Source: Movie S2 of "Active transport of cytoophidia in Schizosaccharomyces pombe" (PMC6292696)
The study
The authors film cytoophidia, micrometre-sized filaments of the metabolic enzyme CTP synthase (CTPS) with no membrane, in living fission yeast. They track single filaments in control cells and in cells with parts of the cytoskeleton or a motor protein disrupted.

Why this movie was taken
It is the example of a cell treated with 25 µg/ml carbendazim (MBC) for 30 min before imaging to disrupt microtubules. The identification rests on the file number; if that is offset by one, this would be the control cell (1% DMSO). CTPS is fused to YFP and expressed from its own promoter; the bright signal in this single greyscale panel is CTPS-YFP. Cells were under agarose at 32°C and filmed in one fixed focal plane. Images were taken about every 0.26 s for 5 min; the movie keeps fewer frames, about 2.56 s apart, with the time printed at the top (0 to 299.52 s). Scale bar probably 2 µm, as in the paper's figures; the movie legend does not give it.

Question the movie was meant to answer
How does a cytoophidium behave over 5 min in a cell treated to disrupt microtubules?

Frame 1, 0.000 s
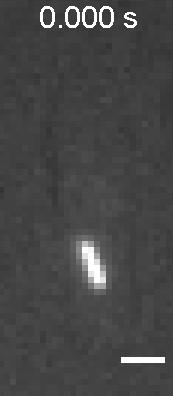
CTP synthase (CTPS) makes CTP from UTP, using ATP and glutamine, and so supplies nucleotides for RNA, DNA and phospholipid synthesis. In structural work from other systems, CTPS tetramers stack into polymers, and these bundle side by side into a cytoophidium, which has no membrane to hold it together. Fission yeast can carry these filaments in the cytoplasm and in the nucleus; this frame does not show which compartment holds this one.

A body this large should diffuse slowly in crowded cytoplasm, so any larger movement would need a push, a track or flow of its surroundings. Interphase fission yeast offers two candidate systems: microtubule bundles along the cell's long axis, and actin cables travelled by myosin V. MBC blocks tubulin polymerisation, so if this is the treated cell, its microtubules should be largely lost, though no tubulin marker confirms it. Movement that persists would argue against a need for intact microtubules.

At the start, CTPS-YFP is concentrated in one straight, compact rod, about 2 µm long if the bar is 2 µm, and the surroundings are close to background. Much of the detectable enzyme in this plane is therefore assembled. The rod's unbent shape suggests a stiff bundle. One frame cannot say whether it is moving.

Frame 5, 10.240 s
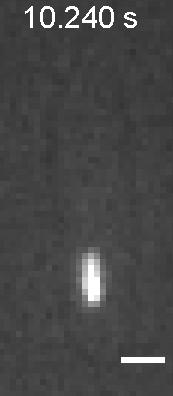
The cytoophidium is mobile: it slips along its own axis and rocks as one rigid body, so it is not fixed firmly at both ends to a cell structure. Over about 5 s it turns slightly, then swings nearly 30° to the opposite tilt between 5.1 and 7.7 s, and by 10.2 s it has come partly back. Its centre meanwhile slides about 0.7 µm (if the bar is 2 µm), nearly all of it lengthwise and one way, in steps of 0.05–0.3 µm; sideways shifts stay near 0.1 µm.

It stays straight and keeps about the same length, so the CTPS bundle is moving rather than growing at one end and shrinking at the other. The reversing rotation fits thermal jostling or random stirring of the surroundings. The one-way slip is suggestive of a push or of guidance along the rod, but four steps cannot establish either. If MBC worked here, intact microtubules are not needed for this small-scale motion; ten seconds cannot show whether they matter for longer journeys.

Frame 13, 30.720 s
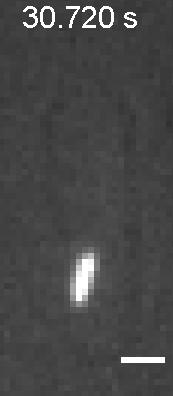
The cytoophidium keeps wandering locally rather than travelling. It turns gradually through about 25° between 10 and 28 s, then swings a little back by 31 s. Between 18 and 20.5 s it also slips about 0.35 µm roughly along its length (if the bar is 2 µm), hesitates, and has given that back by 28 s. After 20 s its centre lies only about 0.4 µm away, mostly sideways.

A motor walking along one track would be expected to give longer, directed runs, so none is evident here. Yet jostling alone does not explain the slips easily: in the paper's LatA-treated cell, where actin is disrupted, a rod of similar size turns about as much over tens of seconds but slides only about 0.05 µm per 2.6 s and never more than about 0.1 µm. Rocking therefore needs no actin, whereas slips this large probably reflect actin-dependent pushing or stirring, with the caution that each condition is one cell.

The bundle stays straight and similar in length, so CTPS assembly shows no clear change. Slight dimming of one end at 28 s is probably that end tipping out of focus, since it brightens again by 31 s.

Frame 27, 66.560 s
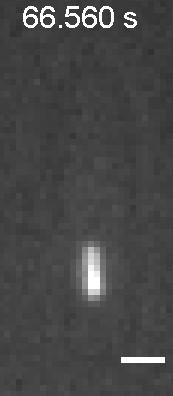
The cytoophidium stays in the same neighbourhood but moves unevenly. After slipping about 0.35 µm roughly along its axis by 36 s, it stays within about 0.25 µm and 10° of one position and tilt until 54 s. Between 54 and 61 s it swings about 15° past its former upright and shifts about 0.4 µm, nearly all of that in one 2.6 s step, then drifts slightly sideways. At 66.6 s its centre lies only about 0.5 µm from where it was at 31 s.

A quiet spell followed by a reorientation is what a large rod might do if crowded surroundings or a weak attachment briefly caged it. The single 0.4 µm slip is several times the largest step in the LatA-treated cell, so an occasional active push is more likely than a chance thermal step. The lack of a sustained run still gives no sign of motor transport along one track.

The CTPS bundle stays straight and similar in length. One end is dimmer at 66.6 s, probably tilted out of the focal plane; loss of CTPS there cannot be excluded unless it brightens again.

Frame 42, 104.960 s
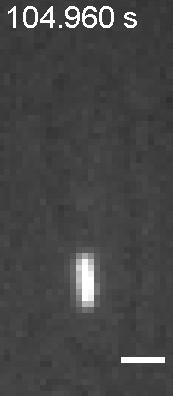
The cytoophidium is still confined to its neighbourhood, but it is not quiet: after drifting gently until 87 s it jerks to and fro along its own axis. Its centre jumps about 0.4 µm one way by 90 s, nearly as far back by 92 s, out again by 95 s and partly back by 97 s (if the bar is 2 µm). Its tilt changes only by 10–15° in the whole interval. By 100 s it shifts about 0.3 µm sideways as it straightens.

These jumps average about 0.15 µm/s and reverse at once, so they are not a motor run along one track. They are also several times the largest step in the paper's LatA-treated cell, where a similar rod barely slides. Alternating pushes or local stirring by the actin system, against crowded surroundings that return the rod, fit better than diffusion alone; nothing here labels actin to confirm it.

The end that was dim at 66.6 s has regained brightness by 79–87 s, and the whole rod, fainter at 72 s, is brighter by 97 s. That favours tilting and drifting through the focal plane over loss of CTPS; the bundle stays straight and similar in length.

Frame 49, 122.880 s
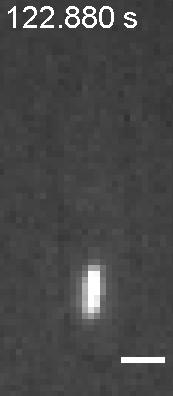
The cytoophidium changes from jerking to a slow creep along its length: from 105 to 120 s every sampled step goes the same way, adding about 0.5 µm (if the bar is 2 µm), before a slight reversal by 123 s. It drifts roughly 0.3 µm sideways overall, while rocking only about 10° to either side of upright. The creep averages about 0.035 µm/s, far below the 1.2 µm/s or so reported for Myo52 cargo on fission yeast actin cables (PMC3386988), so this is not ordinary vesicle-like transport.

A slow pace does not rule out an active cause. The rod in the paper's control cell also advances at about 0.04 µm/s for tens of seconds, whereas those in the LatA-treated and myo52Δ cells show no comparable advance. A large load, a few intermittent motors or slow local flow could give such a creep; six same-direction steps are suggestive, not proof.

At 110 s the CTPS bundle looks shorter and wider, but it is long and slim again by 113 s. Such a quick recovery suggests brief tilting out of the focal plane, perhaps with motion blur, rather than CTPS disassembly and regrowth.

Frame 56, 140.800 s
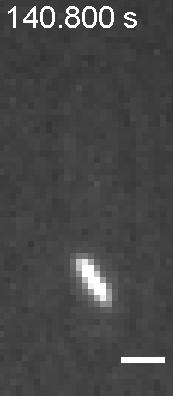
The cytoophidium turns sharply after a spell of little rotation, so whatever limited its rocking earlier was loose or temporary. From 123 to 136 s it stays nearly upright and slides about 0.4 µm along its axis, then more than half way back (if the bar is 2 µm). It next swings roughly 20° by 138 s and about 15° more the same way by 141 s. The two ends move in opposite directions with little sideways displacement of the centre, so the rod turns about its middle rather than pivoting on one end. That argues against a firm tether at either tip, though a flexible link near the middle remains possible. As it turns, it also slips about 0.3 µm.

Two same-direction steps do not establish an active drive. Still, a turn of more than 30° in 5 s exceeds any in the paper's control, LatA-treated or myo52Δ cells, where it stays at about 15° or less; those rods may simply have had less room. Crowded surroundings that cage the rod, then relax, or a brief actin-driven push could explain the pause and release. The CTPS bundle stays straight and about equally long, so it turns without visible bending or disassembly.

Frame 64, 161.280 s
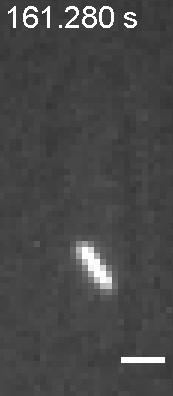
The cytoophidium rocks back and forth about its middle, then makes a quick slide along its length. Its tilt falls by about 20° by 148 s, returns most of the way within the next 2.5 s, reverses again by 154 s and swings back nearly 20° by 161 s. This repeated undoing weakens the case that the same-direction turn ending at 141 s was driven in one sense; random jostling or stirring fits the rotation better.

Its centre moves little until 154 s, then slips about 0.5 µm along its axis in one 2.6 s step (if the bar is 2 µm). The rod does not give this back: over the next two steps it edges slightly further the same way, while the last swing shifts it about 0.2 µm sideways.

The rocking and the slide probably have different causes. In the paper's LatA-treated cell a similar rod still rocks, although in smaller single swings, but it makes no slide of this size, so an actin-dependent push is the likelier source of the slide. The CTPS bundle stays straight and similar in length, so its assembly shows no clear change.

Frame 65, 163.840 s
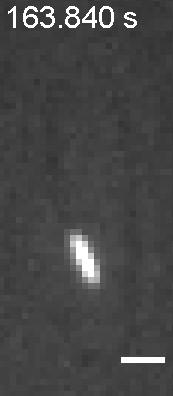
The cytoophidium takes one of its larger steps: its centre moves nearly 0.6 µm in 2.6 s (if the bar is 2 µm), while the rod turns back toward upright by roughly 10°. About 0.5 µm of this is slip along its own axis and 0.25 µm is sideways. Both ends shift the same way, so the whole CTPS bundle has moved rather than pivoted on a fixed tip.

The slip points the same way as the quick slide at 154–156 s and the small steps around it, so the rod has now advanced about 1.2 µm along its axis since 151 s without turning back. The average speed of this step, a little over 0.2 µm/s, is several times the largest in the paper's LatA-treated cell, where the rod hardly slides. An actin-dependent push or local flow is therefore likelier than a thermal excursion, although five same-direction steps, three of them tiny, do not yet prove transport. The bundle stays straight and similarly long, so its CTPS polymers show no visible disassembly.

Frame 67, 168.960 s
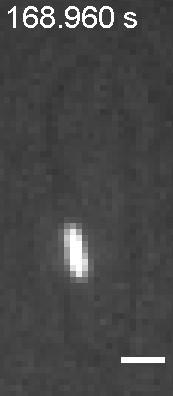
The cytoophidium loses speed after its large step but keeps going the same way. Its centre moves about 0.35 µm by 166 s, partly along its axis and partly sideways, then only about 0.15 µm by 169 s (if the bar is 2 µm). Average speed therefore falls from a little over 0.2 µm/s to roughly 0.06 µm/s. Even so, the rod has now slid about 1.5 µm along its axis since 151 s with no reversal, at about 0.09 µm/s overall. That persistence favours an intermittent push or flow in one direction over separate chance steps.

The rod meanwhile turns another 10–15° toward upright, so it lines up with the long axis of the cell, and it has left the middle of the cell's width for one long side. One end sweeps sideways more than the other, unlike the turn about its middle at 141 s. A passing contact near the quieter end could produce this, but so could sliding and rotation that happen to coincide; since both ends moved in the step before, a lasting tether is unlikely. The CTPS bundle stays straight and similar in length.

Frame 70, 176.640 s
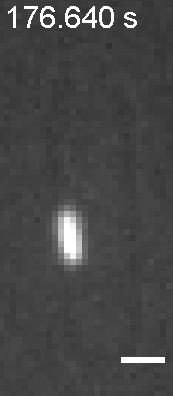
The cytoophidium keeps sliding in the same direction along its own length, with uneven speed. Its centre moves about 0.3 µm by 171.5 s, nearly 0.35 µm by 174 s and about 0.1 µm by 176.6 s (if the bar is 2 µm). The net shift is about 0.7 µm, of which roughly 0.3 µm is sideways. Both ends shift the same way and the tilt changes only by about 5°, so the whole CTPS bundle glides without pivoting.

This extends an unbroken one-way slide that began at about 151 s and now totals about 2.3 µm in 26 s, close to 0.09 µm/s. Independent thermal steps of these sizes would be expected to reverse every few frames. A sustained, fluctuating push along the cell is therefore the better reading, perhaps from actin-based motors or from flow they stir up. Its mean speed is far below the 1.2 µm/s or so of Myo52 vesicle cargo (PMC3386988), so the rod is not simply carried like a vesicle.

The bundle stays straight and similar in length; it looks wider and brighter at 174 s, probably because its focus changed, not because CTPS rearranged.

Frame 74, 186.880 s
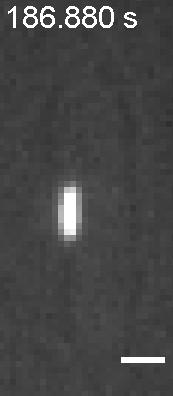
The cytoophidium continues its long one-way slide, pausing once and then speeding up. Its centre moves about 0.3 µm along its axis by 179 s, stands almost still until 182 s, then moves roughly 0.3 and nearly 0.6 µm the same way in the next two steps (if the bar is 2 µm). Sideways drift stays under 0.1 µm, and both ends travel together while the rod turns about 10° to upright, so the whole CTPS bundle glides about 1.1 µm.

Since 151 s the rod has covered about 3.4 µm along its axis in 36 s without a measurable reversal. Diffusion would not normally hold one direction so long, so something in the cell is probably pushing or carrying it, most plausibly the actin system. If MBC worked, intact microtubules are not needed for this. The rod now lies close to one long side of the cell, and its leading end has reached the level of a faint mid-cell patch of signal about 2 µm across, probably the nucleus.

The bundle looks narrower and sharper from 184 s, probably through better focus rather than CTPS repacking.

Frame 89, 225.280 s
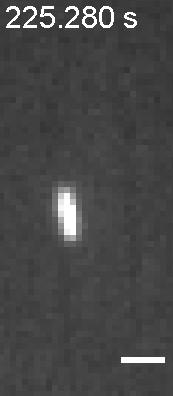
The cytoophidium finishes its long slide and then shuttles. It moves about 0.35 µm further the same way by 192 s, so the slide that began at 151 s covers nearly 3.8 µm in 41 s (if the bar is 2 µm). The rod then goes about 0.5 µm back by 202 s, roughly 0.55 µm out by 212 s, and nearly 0.5 µm back by 225 s, ending almost where it was at 187 s. The direction is therefore not fixed: opposing pushes, or a push that comes and goes, would explain both the slide and the reversals.

The reversals begin once the rod lies between the long side of the cell, about half a micrometre from its axis, and the faint mid-cell patch that is probably the nucleus. Rotation is subdued too: the tilt stays within about 10° and sideways steps are a few hundredths of a micrometre. The narrow space between nucleus and cortex probably hinders turning and leaves only sliding, although an actin cable along the cortex could guide the rod in the same way.

The CTPS bundle stays straight and similar in length.

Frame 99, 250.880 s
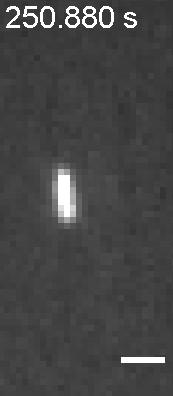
The cytoophidium keeps shuttling along its own axis, but this time the steps add up to a net slide. Its centre shifts about 0.2 µm one way by 230 s, moves about 0.75 µm the other way by 238 s and jumps back nearly 0.4 µm by 240.6 s. It then regains that ground and goes further in four successive steps, ending about 0.8 µm from where it was at 225 s (if the bar is 2 µm). The net direction is that of the earlier long slide, so a short axial tether or cage now looks less likely than the previous near-return suggested.

Sideways drift is only about 0.15 µm and the tilt changes by roughly 5°, both less than a free rod would typically show. The CTPS bundle still lies close against one long side of the cell, beside the faint mid-cell patch that is probably the nucleus, a narrow space that lets it slide but hinders turning. The slides remain several times larger than in the paper's LatA-treated cell, so confinement alone does not explain them; pushing along an actin cable is a possible cause, though neither actin nor the nucleus is labelled. The bundle stays straight and similar in length.

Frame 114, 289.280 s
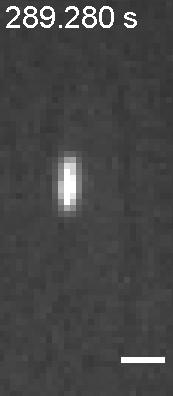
The cytoophidium moves in slow, persistent legs along its own axis, each made of several steps in one direction. It slides about 0.75 µm one way by 264 s, completing a 1.4 µm advance that began at 240.6 s and averages 0.06 µm/s (if the bar is 2 µm). It then creeps about 0.6 µm back by 282 s, at about 0.035 µm/s, and regains roughly 0.4 µm by 289 s. Legs of many same-direction steps with clean turning points suggest a weak drive that reverses, such as competing pushes, more than independent thermal steps. All are much slower than Myo52 vesicle cargo.

The rod holds a tilt of about 10° until 276 s, then comes upright by 282 s and shifts about 0.2 µm sideways by 289 s. The suggested narrow space beside the cell's long side is therefore not rigid, and nothing fixes the rod's angle. If MBC worked, this reversing motion does not require intact microtubules.

The CTPS bundle stays straight and similar in length; one paler end at 289 s is probably slightly out of focus.

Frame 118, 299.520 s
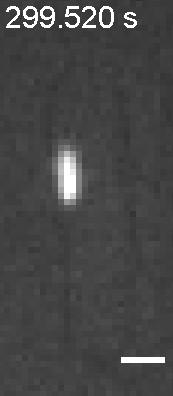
The cytoophidium ends the record still mobile, easing about 0.35 µm along its own axis (if the bar is 2 µm). Most of that comes between 292 and 297 s, followed by near-stillness and a tilt of only about 5°. Every step continues the leg that began at 282 s, now about 0.7 µm at 0.04 µm/s.

The end that was pale at 289 s brightens by 297–299.5 s while the rod's length stays similar, supporting defocus over CTPS loss. The bundle thus remains a stiff, persistent assembly throughout the 5 min.

Overall, the cytoophidium rocks, slides and reverses, and between 151 and 192 s it makes a sustained directed slide of nearly 3.8 µm. If MBC worked, none of this needs intact microtubules. The rod in the paper's control cell moves about as much, whereas those in its LatA-treated and myo52Δ cells stay nearly in place, which points to actin and Myo52 as the source of the sliding. Each condition is one cell, and this movie labels neither, so comparing mean squared displacement in many cells would test it.

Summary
CTP synthase (CTPS) polymers, bundled side by side, form the cytoophidium, a membraneless rod a little over 2 µm long (if the bar is 2 µm) that holds much of the detectable CTPS-YFP. The bundle stays straight and similarly long for 5 min; its dim ends usually recover, which suggests tilting out of focus rather than CTPS loss. On the same scale the faintly visible cell is about 14 µm long and just over 3 µm wide, which suits a fission yeast cell and supports the scale.

From 0 to 105 s the rod rocks, by up to about 30°, and slips to and fro by 0.3–0.4 µm, ending only about 0.8 µm from its start. Between 105 and 151 s it creeps, turns and reverses. From 151 to 192 s it slides nearly 3.8 µm along its axis with no measurable reversal, at about 0.09 µm/s. Until 299.5 s it then shuttles along one long side of the cell with little rotation, in legs of 0.5–1.4 µm, adding about 1.4 µm net.

The net shift is about 4 µm. Sideways steps are much smaller than lengthwise ones, and the lengthwise motion is more persistent than a random walk built from the same steps.

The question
In this cell the cytoophidium stays intact and strongly mobile: it rocks, pauses, slides and reverses, and makes one sustained slide. The frames from 151 to 192 s show that slide; those around 8 and 141 s show turning, those from 87 to 97 s jerking, and those from 192 to 282 s reversals.

The identification as the MBC cell is supported: the next two files match their legends, with nearly motionless rods and, in the myo52Δ one, a stubby cell. In other work, 25 µg/ml MBC removes nearly all fission yeast microtubules within 15–30 min (PMC8015250), though no tubulin marker confirms it here. If it worked, intact microtubules are not required. The control rod is about as mobile: mean squared displacement over 20 s is 0.46 µm² there and 0.58 µm² here. It is only 0.03 µm² in the LatA-treated cell and 0.05 µm² in the myo52Δ cell. The sliding therefore probably depends on actin and Myo52. One cell per condition cannot exclude a modest effect of microtubules.

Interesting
1. Sliding and rotation seem to have different causes. The LatA rod turns about as much as this one over 20–40 s but covers about a twentieth of the mean squared displacement. Jostling could supply the rocking and actin the sliding. LatA with MBC hardly changes the diffusion of 40 nm particles in fission yeast (PMC10027447), so a thicker cytoplasm is an unlikely reason for the stalled rod, though a rod may feel obstacles that small particles do not. Confidence is moderate. Many full-rate tracks, separating lengthwise, sideways and angular motion, would test it.

2. The long slide averages about 0.09 µm/s, against roughly 1.2 µm/s for Myo52 vesicle cargo (PMC3386988). A heavy load, motors on opposed cables, or stirring by other Myo52 traffic could each explain slow, reversible motion. Loss of Myo52 also curls and bundles actin cables (PMC8015250), so the mutant alone does not prove direct carriage. Confidence is low. Imaging Myo52 and actin cables together with CTPS, and testing motor-dead Myo52, would separate these.

3. A faint patch about 2 µm across at mid-cell is probably the nucleus. The rod starts more than 3 µm from it and later passes between it and one long side of the cell, so this cytoophidium is probably cytoplasmic, and the narrow space may be why rotation fades after about 187 s. Guidance by a cortical actin cable could look the same. Confidence is moderate for the compartment and low to moderate for the cause. A nuclear-envelope marker and actin imaging in three dimensions would test both.

